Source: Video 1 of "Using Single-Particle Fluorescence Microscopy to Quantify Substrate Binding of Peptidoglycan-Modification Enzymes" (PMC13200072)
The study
A methods paper. The authors track single fluorescently tagged enzyme particles in living bacteria (sptPALM) and use their mobility as a proxy for binding to the peptidoglycan cell wall.

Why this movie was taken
It is the example of a typical raw image stack. The cells are Myxococcus xanthus strain BN312, which makes DacB, a peptidoglycan-modification enzyme, tagged with photo-activatable mCherry (PAmCherry) from its native locus and promoter. Cells lie on an agarose pad; no drug treatment is mentioned for this movie. A 405-nm pulse of 2-3 s before recording switches on a few PAmCherry molecules per cell, then 561-nm light excites them. Single grey channel, one field, TIRF (about 200 nm depth nearest the coverslip), 100x objective. Bright signal is activated PAmCherry. The protocol uses 100-ms exposures without delay (10 Hz), 100 images per field, and 160-nm pixels; the file has about 116 distinct frames, so its exact timing is unsure. No clock or scale bar is printed.

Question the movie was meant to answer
Can individual DacB-PAmCherry particles be seen in the cells, and how do they behave over time?

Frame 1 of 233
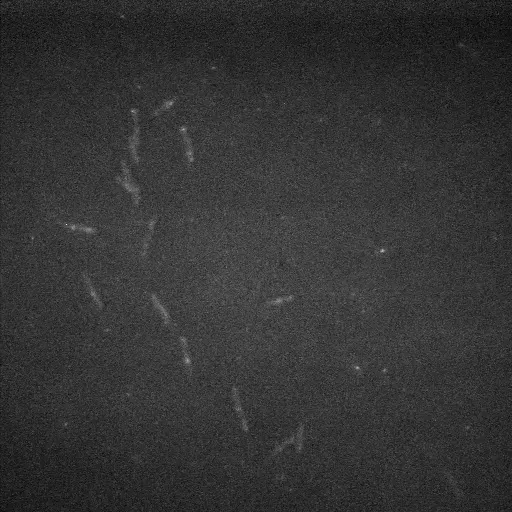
These are rod-shaped *Myxococcus xanthus* cells resting on agarose, each enclosed by a peptidoglycan wall that must be cut and remodelled as the cell grows. DacB is a PBP4-family D-Ala-D-Ala endo/carboxypeptidase that degrades this wall in *M. xanthus*, especially at the poles; its enzymatic part is periplasmic and precipitates with purified peptidoglycan (PMC10475089). Bound to that nearly immobile polymer it should stay put. Unbound DacB is expected to move, but slowly: in earlier 10-Hz tracking the mobile majority diffused at about 0.027 µm²/s, roughly 0.1 µm per exposure, and 13% were immobile (PMC10475089). A mobile DacB would therefore also look like a compact spot, and only following it over many exposures separates the two states.

Just after photoactivation, about a dozen cells show a faint glow along much of their length, with some brighter spots, some near cell ends. The spots are candidate DacB-PAmCherry particles. The glow probably combines overlapping activated molecules and autofluorescence; motion blur could contribute only from molecules much faster than the published tracks. TIRF samples only the cell side nearest the coverslip. Several compact spots lie away from any visible cell and cannot be assigned to DacB.

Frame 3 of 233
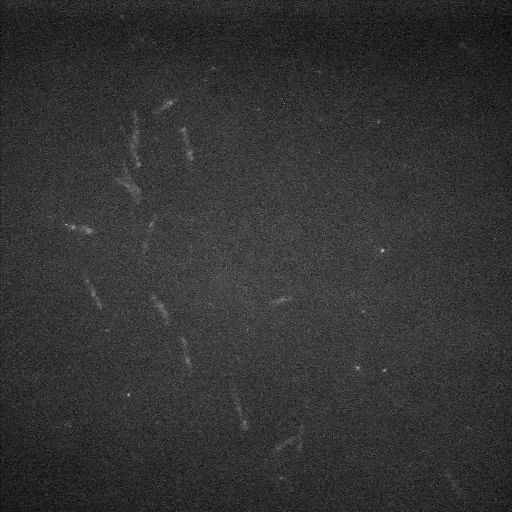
The DacB-PAmCherry signal rearranges within the cells while the cells themselves stay put, so the change probably reflects the labelled molecules rather than gliding or growth. In one long cell, a bright spot at one end is gone in the next exposure and another stands near the opposite end, more than 8 µm away. DacB tracked elsewhere moves about 0.1 µm in 0.1 s (PMC10475089), so these must be different molecules: one bleached or blinked off while another became fluorescent or entered the TIRF layer. Such one-exposure flashes show neither binding nor unbinding.

Elsewhere, a bright patch near one end of a cell persists, which either a wall-held or a slowly diffusing DacB would do over so short a time. The sharpest point at one cell's end stays fixed and is about one pixel wide, so it is probably a camera hot pixel. Some off-cell spots persist and others brighten, showing that neither stillness nor flicker identifies DacB.

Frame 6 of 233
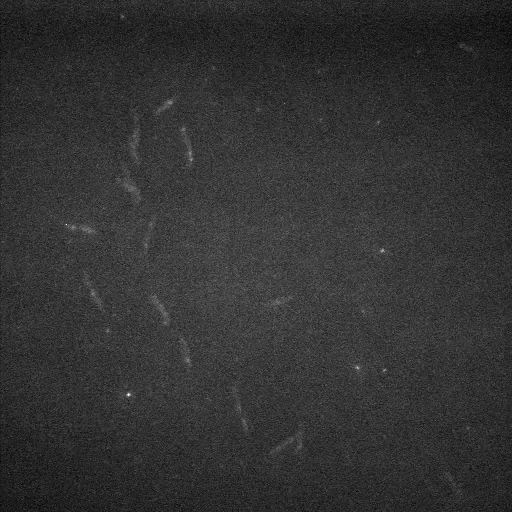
DacB-PAmCherry spots keep their places in several cells, but over a tenth of a second this cannot separate wall-held from mobile enzyme, because published mobile DacB would shift by only about 0.1 µm. In the curved cell near the top of the left-hand group, one spot sits at a pole and a second signal lies farther along the rod. Two cells beyond the slender cell in the middle of the group, a compact spot sits about midway along the rod. In the next cell beyond that, the compact spot near the far end weakens while the cell body keeps its faint glow. That molecule may have blinked, bleached or left the TIRF layer. Release from the wall alone would not make it vanish, since a freed DacB moving at the published rate would still show as a spot.

The glow still fills the same cell outlines. Several cells look slightly dimmer, probably from early bleaching. The strongest gain is in an isolated spot outside any visible cell, now brighter than the spots inside cells, so tracks need to be restricted to cell outlines.

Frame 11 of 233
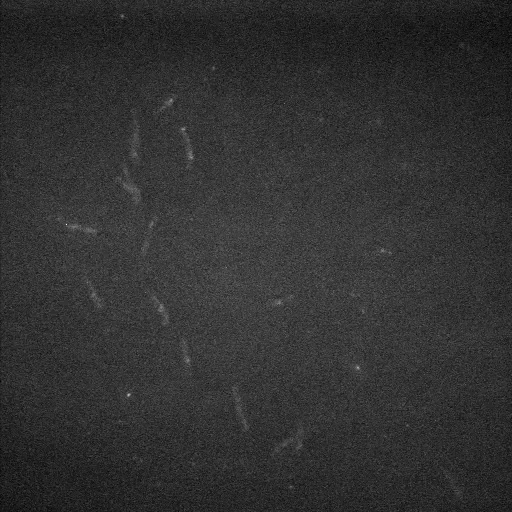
DacB-PAmCherry is standing still at two places in one cell. In the slightly curved cell near the top of the left-hand group, a compact spot marks the pole facing its short neighbour, and a second, broader signal lies farther along the rod. Both have been there since the recording began, about 0.4 s if distinct images are 0.1 s apart, and the polar spot has strayed by little more than 0.1 µm. Wall attachment would do this, but DacB diffusing at its published rate would wander only about 0.2 µm in that time, so the case is still open. The second cell beyond the slender one likewise keeps its mid-rod spot.

In the isolated cell near the centre, glow gives way to a compact spot. An enzyme may have entered the TIRF layer, recovered from a dark state or stood out as its neighbours dimmed.

Outside the cells, several spots dim or vanish while another persists. Bleaching or blinking of adsorbed fluorophores could explain this, so spot lifetime alone cannot report how long DacB stays bound.

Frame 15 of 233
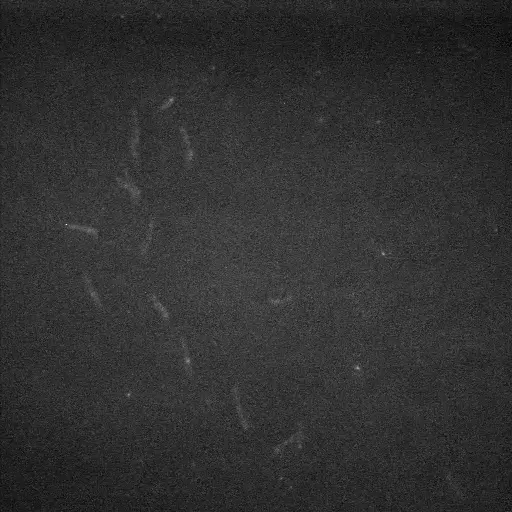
DacB-PAmCherry in the second cell beyond the slender one is becoming a good candidate for wall attachment. Its compact spot, about midway along the rod, has kept its place since the first exposure, within about 0.1 µm over some 0.6 s, and now stands out clearly. A mobile DacB could still stay that close by chance, so longer tracking is needed.

The curved cell near the top shows why brightness is a poor guide to binding. Its polar spot falls to less than half its brightness in the last exposure without moving, as a blinking fluorophore would, while the patch farther along that rod persists but looks broader.

The central isolated cell loses its compact spot and keeps only signal spread along its body. In the cell between the slender one and its second neighbour, a bright patch midway along the rod also flattens. Bleaching, blinking or movement out of the TIRF layer could do either. Outside the left-hand cells, a spot flares and then dims without moving, as fluorophores do when they blink, and such gaps would break DacB tracks too.

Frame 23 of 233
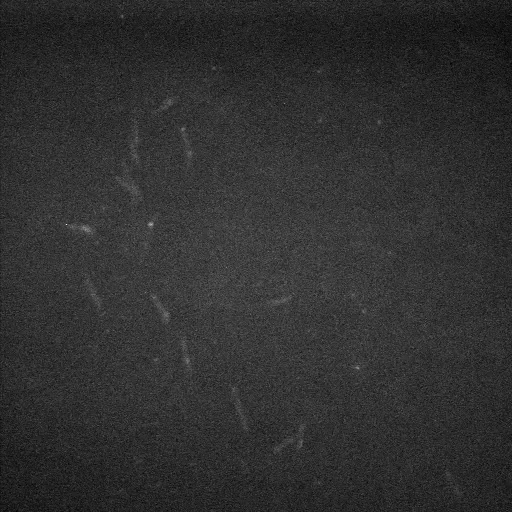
A single DacB-PAmCherry molecule, or a very few, has probably become fluorescent: in the slender cell in the middle of the left-hand group, a bright compact spot appears near one end only in the last view, where the cell had shown just faint glow. Bound and slowly mobile DacB would both look compact in one exposure. Its abruptness points to late activation, recovery from a dark state or entry into the TIRF layer rather than to capture by peptidoglycan.

In the second cell beyond it, the mid-rod spot still keeps its place although it weakens slightly. It has now stayed within about 0.1 µm for close to a second, by which time a mobile DacB would usually have wandered 0.2 µm or more, so wall attachment is gaining support.

In the curved cell near the top, the polar spot recovers in the next exposure at the same pole and persists, so its dimming was a flicker and not a release. An off-cell spot also dims, recovers and vanishes without moving, as a blinking fluorophore would.

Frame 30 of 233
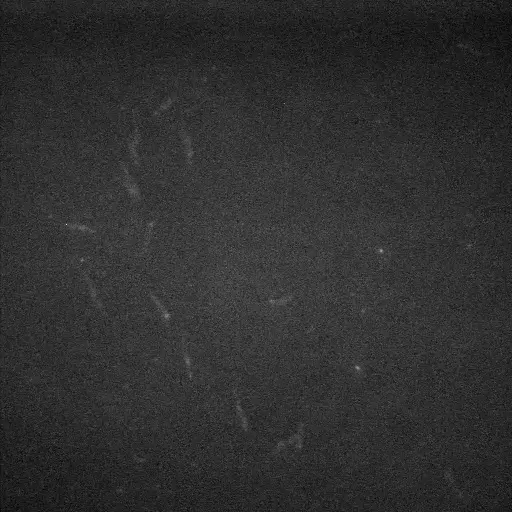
DacB-PAmCherry ends one of its steadiest tracks. In the curved cell near the top, the polar spot has stayed within about 0.15 µm for roughly 1.2 s and then fades over two exposures. A DacB moving at the published rate would rarely stay so close for that long, so it was probably held by peptidoglycan and then bleached. The patch farther along that rod remains.

In the slender cell, the bright spot keeps its place for three exposures, about 0.3 s, then drops to a faint remnant. The abrupt loss fits one or very few fluorophores bleaching or blinking off, and the track is too short to tell bound from mobile enzyme.

In the cell below it, signal condenses into a sharp spot near the pole facing the next cell and stays there, with only small shifts. In the second cell below, the mid-rod spot still persists, and a small spot now appears near its far pole. A new, equally stationary spot outside any visible cell shows that immobility identifies wall binding only inside a cell outline.

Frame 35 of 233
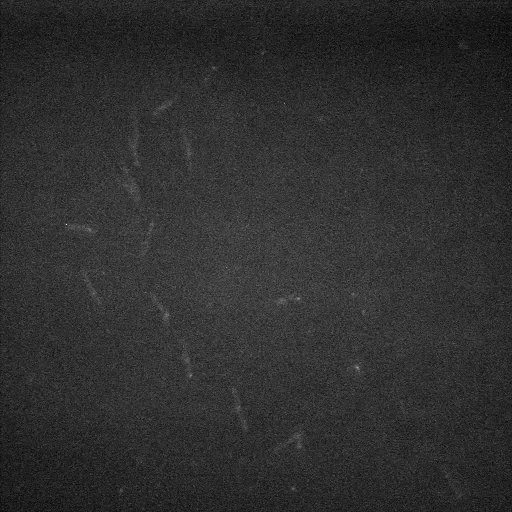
DacB-PAmCherry is most convincingly held in the second cell below the slender one. Its mid-rod spot stays at one place within about 0.15 µm from the start of the recording, about 1.5 s if distinct images are 0.1 s apart, and its wandering does not grow with time. A mobile DacB would be expected to stray about 0.3 µm, so peptidoglycan attachment is the best reading, although molecules replacing one another at one site remain possible. The spot is now about half as bright but still in place, as expected if some of its fluorophores have bleached. A second, smaller spot stays near that cell's far pole.

In the cell just below the slender one, the spot near the pole facing its neighbour also persists, though it shifts slightly more and weakens by the end.

In the isolated central cell, compact signal at one end gives way to a glowing body, and in the last view a sharp spot appears at or just beyond the opposite end. A different molecule must have lit up there. Two steady off-cell spots disappear abruptly in the last view, as bleaching or blinking would cause, so the end of a stationary track need not mean release.

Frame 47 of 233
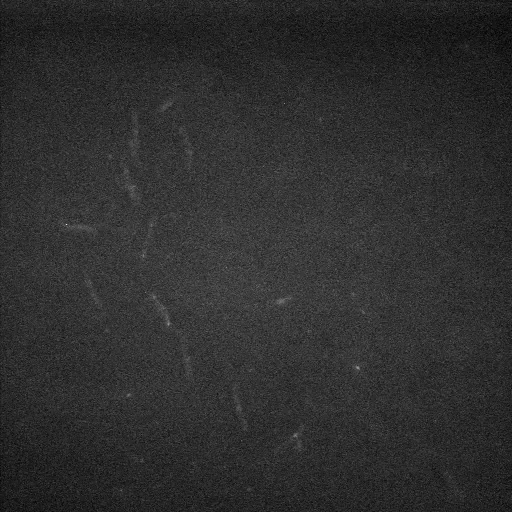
DacB-PAmCherry in the cell just below the slender one changes where it is seen. The spot near the pole facing its neighbour lasts about 1 s in all, with small shifts, then weakens. In the last view, compact spots stand at both ends, one of them at the very tip, about 1 µm or more from the lost spot. DacB at its published mobility would cover only 0.1-0.2 µm in that time, so another molecule lighting up as the first bleached is far likelier than one enzyme letting go and rebinding.

The isolated central cell loses its sharp end spot by the next view, so that molecule was seen only once, with no evidence of binding. Signal elsewhere in this cell spreads along the body, then condenses again, as a few flickering molecules would do. The next cell below the first also loses its small polar spot early and keeps a weak signal at its mid-rod site.

The slender cell gains a polar spot only at the end, too late to judge. Outside the cells, one bright spot stays fixed throughout.

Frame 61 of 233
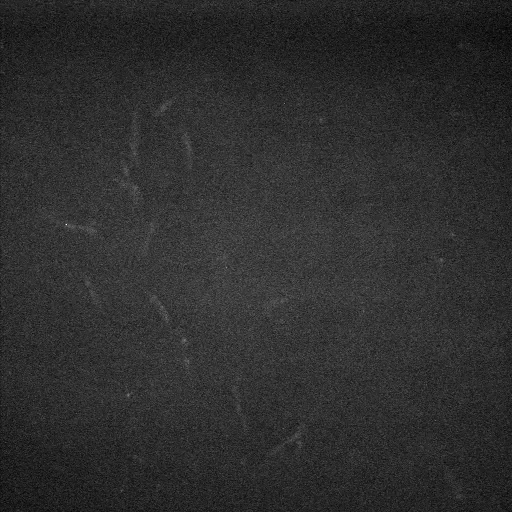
DacB-PAmCherry in the second cell below the slender one gathers at the pole facing its neighbour. The spot appears there early and stays in every later view, about 0.6 s if distinct images are 0.1 s apart, straying by less than 0.2 µm. Wall attachment would do this, but so could DacB at its published mobility over so short a time. Farther along the same rod, faint signal stays at the mid-rod site that was bright from the start.

In the short cell at the top of the group, signal moves instead: a rather broad spot travels about 1.1 µm along the rod in 0.3 s, toward one pole. That is several times faster than tracked mobile DacB, so it may be an unusually free molecule or a succession of different molecules lighting up.

In the cell just below the slender one, signal near the pole facing its neighbour persists, broadens, sharpens again and finally fades. The isolated central cell alternates between compact and spread signal. The slender cell loses its polar spot by the next view. Outside the cells, the steady bright spot also vanishes abruptly after about 2 s, probably by bleaching or blinking.

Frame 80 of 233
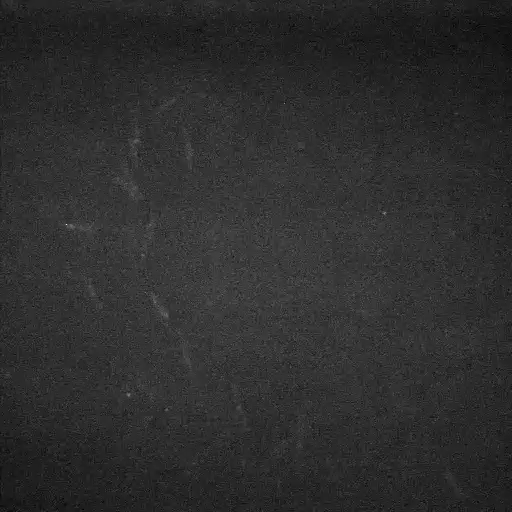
DacB-PAmCherry moves visibly in two cells. In the short cell at the top of the group, the travelling spot covers another 1.3 µm in 0.2 s, reaches the pole and then fades; with the earlier stretch it has moved more than 2 µm in half a second, much faster than published mobile DacB. A fast molecule or a relay of different molecules could produce this. In the cell just below the slender one, signal returns near the pole facing its neighbour and stays for about 0.7 s, but creeps roughly 0.5 µm along the rod, so it is probably mobile enzyme, or successive molecules, rather than one fixed to the wall.

The next cell down keeps its polar spot one more exposure, shows signal about 0.8 µm farther in, then loses it. The slender cell gains a spot near its far end that stays for about five exposures. In the long cell near the top, a new compact spot settles nearer one end and barely moves.

The isolated central cell briefly shows a compact spot, then almost disappears, probably as its few active fluorophores bleach or go dark. The final view is smoothed by compression, so its fainter glow elsewhere is not evidence of bleaching. A new off-cell spot stays equally fixed.

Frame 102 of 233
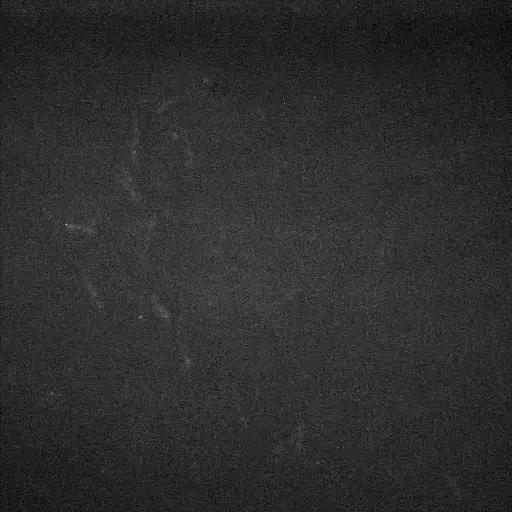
DacB-PAmCherry returns to a site it held before. In the second cell below the slender one, the mid-rod spot brightens again early in the interval and keeps its place to the end. It lies within 0.1 µm of where the first spot stood in the opening second and a half, and faint signal marked the site in between. A wall-held cluster with blinking or newly lit fluorophores fits this, as does a favoured binding site.

Two other cells hold spots as firmly. In the cell with the suspected hot pixel, a compact spot just inside that pole stays within about 0.13 µm for around 1 s, and in the long cell near the top a spot stays fixed after one shift of about 0.3 µm. Both are steadier than published mobile DacB should be.

In the cell just below the slender one, the spot brightens, then runs about 1.5 µm back along the rod in half a second and fades, faster than published mobile DacB, unless different molecules took turns.

The slender cell's far spot flares, disappears, returns at the same place and is lost again. A still molecule that blinks probably explains this. A fixed new spot beside the cells shows that immobility alone does not identify binding.

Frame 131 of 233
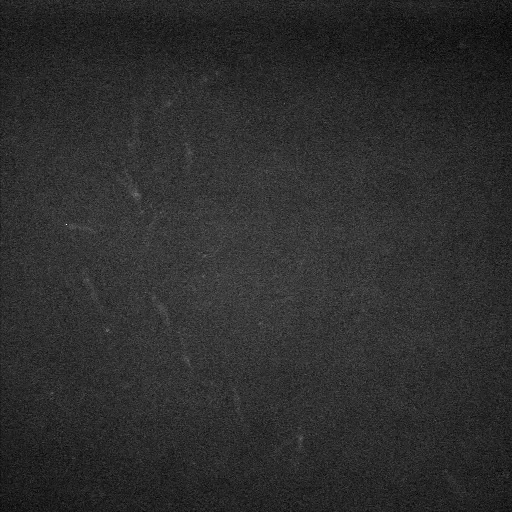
DacB-PAmCherry completes one of its longest still tracks in the long cell near the top. The compact spot nearer one end, already fixed in the last interval, stays within about 0.15 µm for another second, roughly 1.5 s since its last shift, and then fades. DacB at its published mobility would be expected to wander about 0.3 µm, so peptidoglycan probably held it; fading at an unchanged place points to bleaching rather than release.

In the second cell below the slender one, the bright mid-rod spot lasts about three more exposures and then drops to weak signal at the same site, so it dims rather than departs.

In the leftmost slanted cell, signal gathers near one end and stays for about 0.5 s, suggestive of wall capture but too short to exclude slow diffusion. A fixed spot in line with that rod lies nearly 3 µm beyond its visible end, at a place that also lit up early in the movie; it is probably adsorbed fluorophore. The slender cell regains its far-end spot briefly, again at the same place, then loses it. In the cell just above it, a compact spot brightens only at the end, too late to judge.

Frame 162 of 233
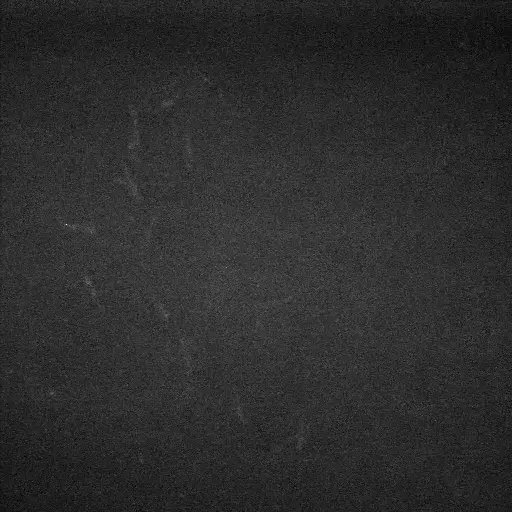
DacB-PAmCherry shows no bright hold that lasts the whole interval; molecules become visible briefly at scattered sites. The strongest is in the cell at the foot of the left-hand chain, where a bright compact spot flashes near the pole facing its neighbour for two exposures and is gone. A molecule lighting up and bleaching, or dipping into the TIRF layer, would look like this, and 0.2 s says nothing about binding.

In the leftmost slanted cell, the spot near one end survives one or two exposures, spreads into faint body glow, then sharpens near the same place at the end. In the cell just above the slender one, compact signal keeps returning at one place through much of the interval, flickering and too weak to track well, which suggests a favoured or wall-held site. The second cell below the slender one has only a one-view brightening at its mid-rod site and faint signal near the pole facing its neighbour.

The isolated central cell, nearly invisible before, glows faintly again and then fades. Permanent bleaching cannot fully explain its earlier darkness; dark-state recovery, late activation or movement into the TIRF layer could.

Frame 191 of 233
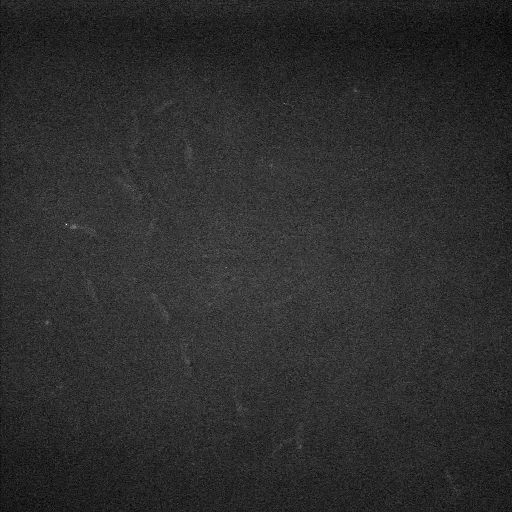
DacB-PAmCherry is now visible as two slowly moving spots rather than fixed ones. In the cell with the suspected hot pixel at its tip, a compact spot emerges just inside that pole, separate from the fixed pixel, and brightens over about 0.6 s while creeping roughly 0.3 µm inward. In the slender cell, a spot near the far end stays visible for about 0.8 s while drifting some 0.4 µm toward the pole, then vanishes. Movements of this size are roughly what DacB tracked elsewhere shows in its mobile state (PMC10475089), so these are better candidates for mobile enzyme than for enzyme fixed to peptidoglycan. Different molecules lighting up side by side could also shift a spot, and the brightening may mean a second fluorophore joined the first.

In the cell just below the slender one, a compact spot brightens near the pole facing its neighbour for about four exposures and fades, too briefly to judge. The leftmost slanted cell keeps its spot near one end for a few exposures, then returns to faint body glow, so that site shows no sustained hold.

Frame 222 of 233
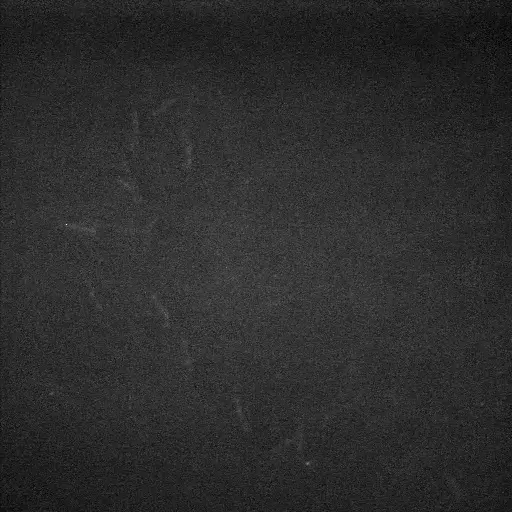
DacB-PAmCherry fades from the pole in the cell with the suspected hot pixel at its tip. The spot inside that pole keeps creeping inward at first, about 0.5 µm since it brightened, then weakens as signal appears farther along the rod, and gives way to glow along the body. It was visible for about 1 s in all if distinct images are 0.1 s apart. The signal farther along lies about 2 µm away, too far for DacB at its published mobility to reach in one exposure, so a second molecule lighting up as the first bleached is likelier than release of the first. Near the opposite end, signal brightens repeatedly in the later exposures but shifts about, so it shows no steady hold.

The leftmost slanted cell briefly concentrates signal partway along its body, then returns to faint glow. Other cells mainly fluctuate near the noise, and none forms a clear lasting hold.

Nearly 2 µm beyond one of the lowest cells, a bright spot appears late and stays put for about three exposures. It could be an enzyme in an unseen part of that cell, but adsorbed fluorophore is likelier.

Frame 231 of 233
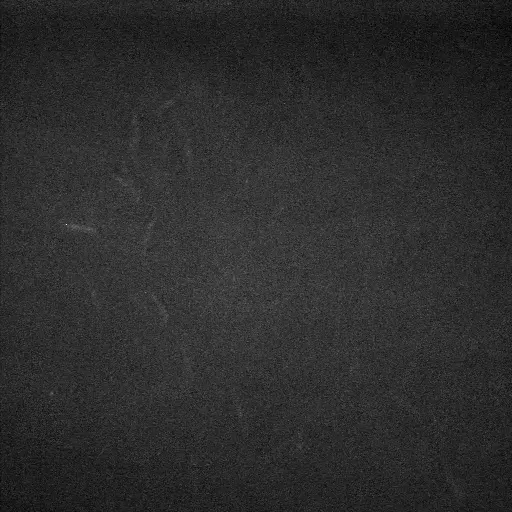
DacB-PAmCherry ends the recording mostly as spread-out signal, with no new hold inside a cell. In the cell with the suspected hot pixel at its tip, glow extends along the whole body in every view and no compact spot returns near that pole. Several overlapping molecules, with some autofluorescence, are the likelier source; DacB at its published mobility moves only about 0.1 µm per exposure and would not smear along the rod, so blur would need a faster population.

The slender cell's body becomes easier to see, without a lasting polar spot, so a few molecules may have become fluorescent or entered the TIRF layer. The leftmost slanted cell brightens toward one end and then dims, too briefly to show capture by peptidoglycan.

The bright spot beyond one of the lowest cells is lost by the next view and does not return, as bleaching or a long dark state would cause. Another off-cell spot remains fixed. The cells have kept their positions throughout, so the movie can resolve candidate DacB particles, but measuring binding needs many tracks confined to cell outlines.

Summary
DacB, a PBP4-family peptidase, meets the *Myxococcus xanthus* peptidoglycan wall in the periplasm. Held by that nearly immobile polymer, it should stay within about one pixel. Unbound it is still slow: earlier tracking gave about 0.027 µm²/s for mobile DacB and 13% immobile (PMC10475089), so both states look like compact spots in one exposure, and only tracks approaching a second separate them. Photoactivation makes a small, changing subset of DacB-PAmCherry molecules visible.

The file holds about 97 distinct images, about 9.7 s at 0.1 s each; the other frames are repeats or compression versions. At the start, about a dozen cells carried body glow and spots. Spots stayed within about 0.15 µm for 1.2-1.5 s in the curved cell (a pole), the second cell below the slender one (mid-rod) and, between about 4 and 5.5 s, the long cell and the cell with the suspected hot pixel. Others moved: some crept 0.3-0.5 µm, and two signals ran 1.5-2.5 µm in half a second. Glow in the measured cells fell by roughly 60%, fastest in the first 2 s, probably mostly by bleaching, though some molecules brightened late. The cells stayed put.

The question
The movie answers this partly. Candidate DacB-PAmCherry particles can be seen inside cells: a mid-rod spot in the second cell below the slender one at frame 15, and spots at both ends of the cell above it at frame 47. Some stay still longer than mobile DacB should (notes at frames 30, 35, 102 and 131), as wall-bound enzyme would; others creep along the rod (frames 80, 191 and 222), flash or vanish. The steady spots lie mid-rod as well as near poles, in line with the nearly even distribution reported for untreated cells (PMC10475089).

These few tracks cannot prove that each spot is one molecule, nor separate release from bleaching and blinking. Holds under about half a second fit either state, and fixed off-cell spots look similar. The movie shows the raw behaviour but not a bound fraction, which needs many tracks.

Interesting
1. Two signals ran along their rods much faster than published mobile DacB: in the short top cell (frames 61-80) and the cell below the slender one (frame 102). A fast, briefly free population, which tracking of spots in focus for 0.4-1.2 s could miss, or different molecules lighting up in turn, would explain this. Confidence is low. Shorter exposures and sparser activation would test it.

2. Signal returns to the same places: the slender cell's far end (frames 80-131), and a mid-rod site two cells below, within 0.1 µm after about 2 s. Wall-held molecules may blink, or different molecules may use a favoured site. Off-cell spots also went dark and returned in place, so blinking could be enough. PAmCherry dark times in fixed cells would help separate these. Catalytically inactive DacB would not serve as a non-binding control, since the S75A mutant binds peptidoglycan more tightly (PMC10475089).

3. Body glow fades in most cells, and the central cell nearly vanishes (frame 131) before briefly returning. Much of the glow may be overlapping DacB-PAmCherry rather than stable autofluorescence, but autofluorescence can bleach too. Confidence is high for the fading and low for its source. Untagged cells and cells without the 405-nm pulse would test it.

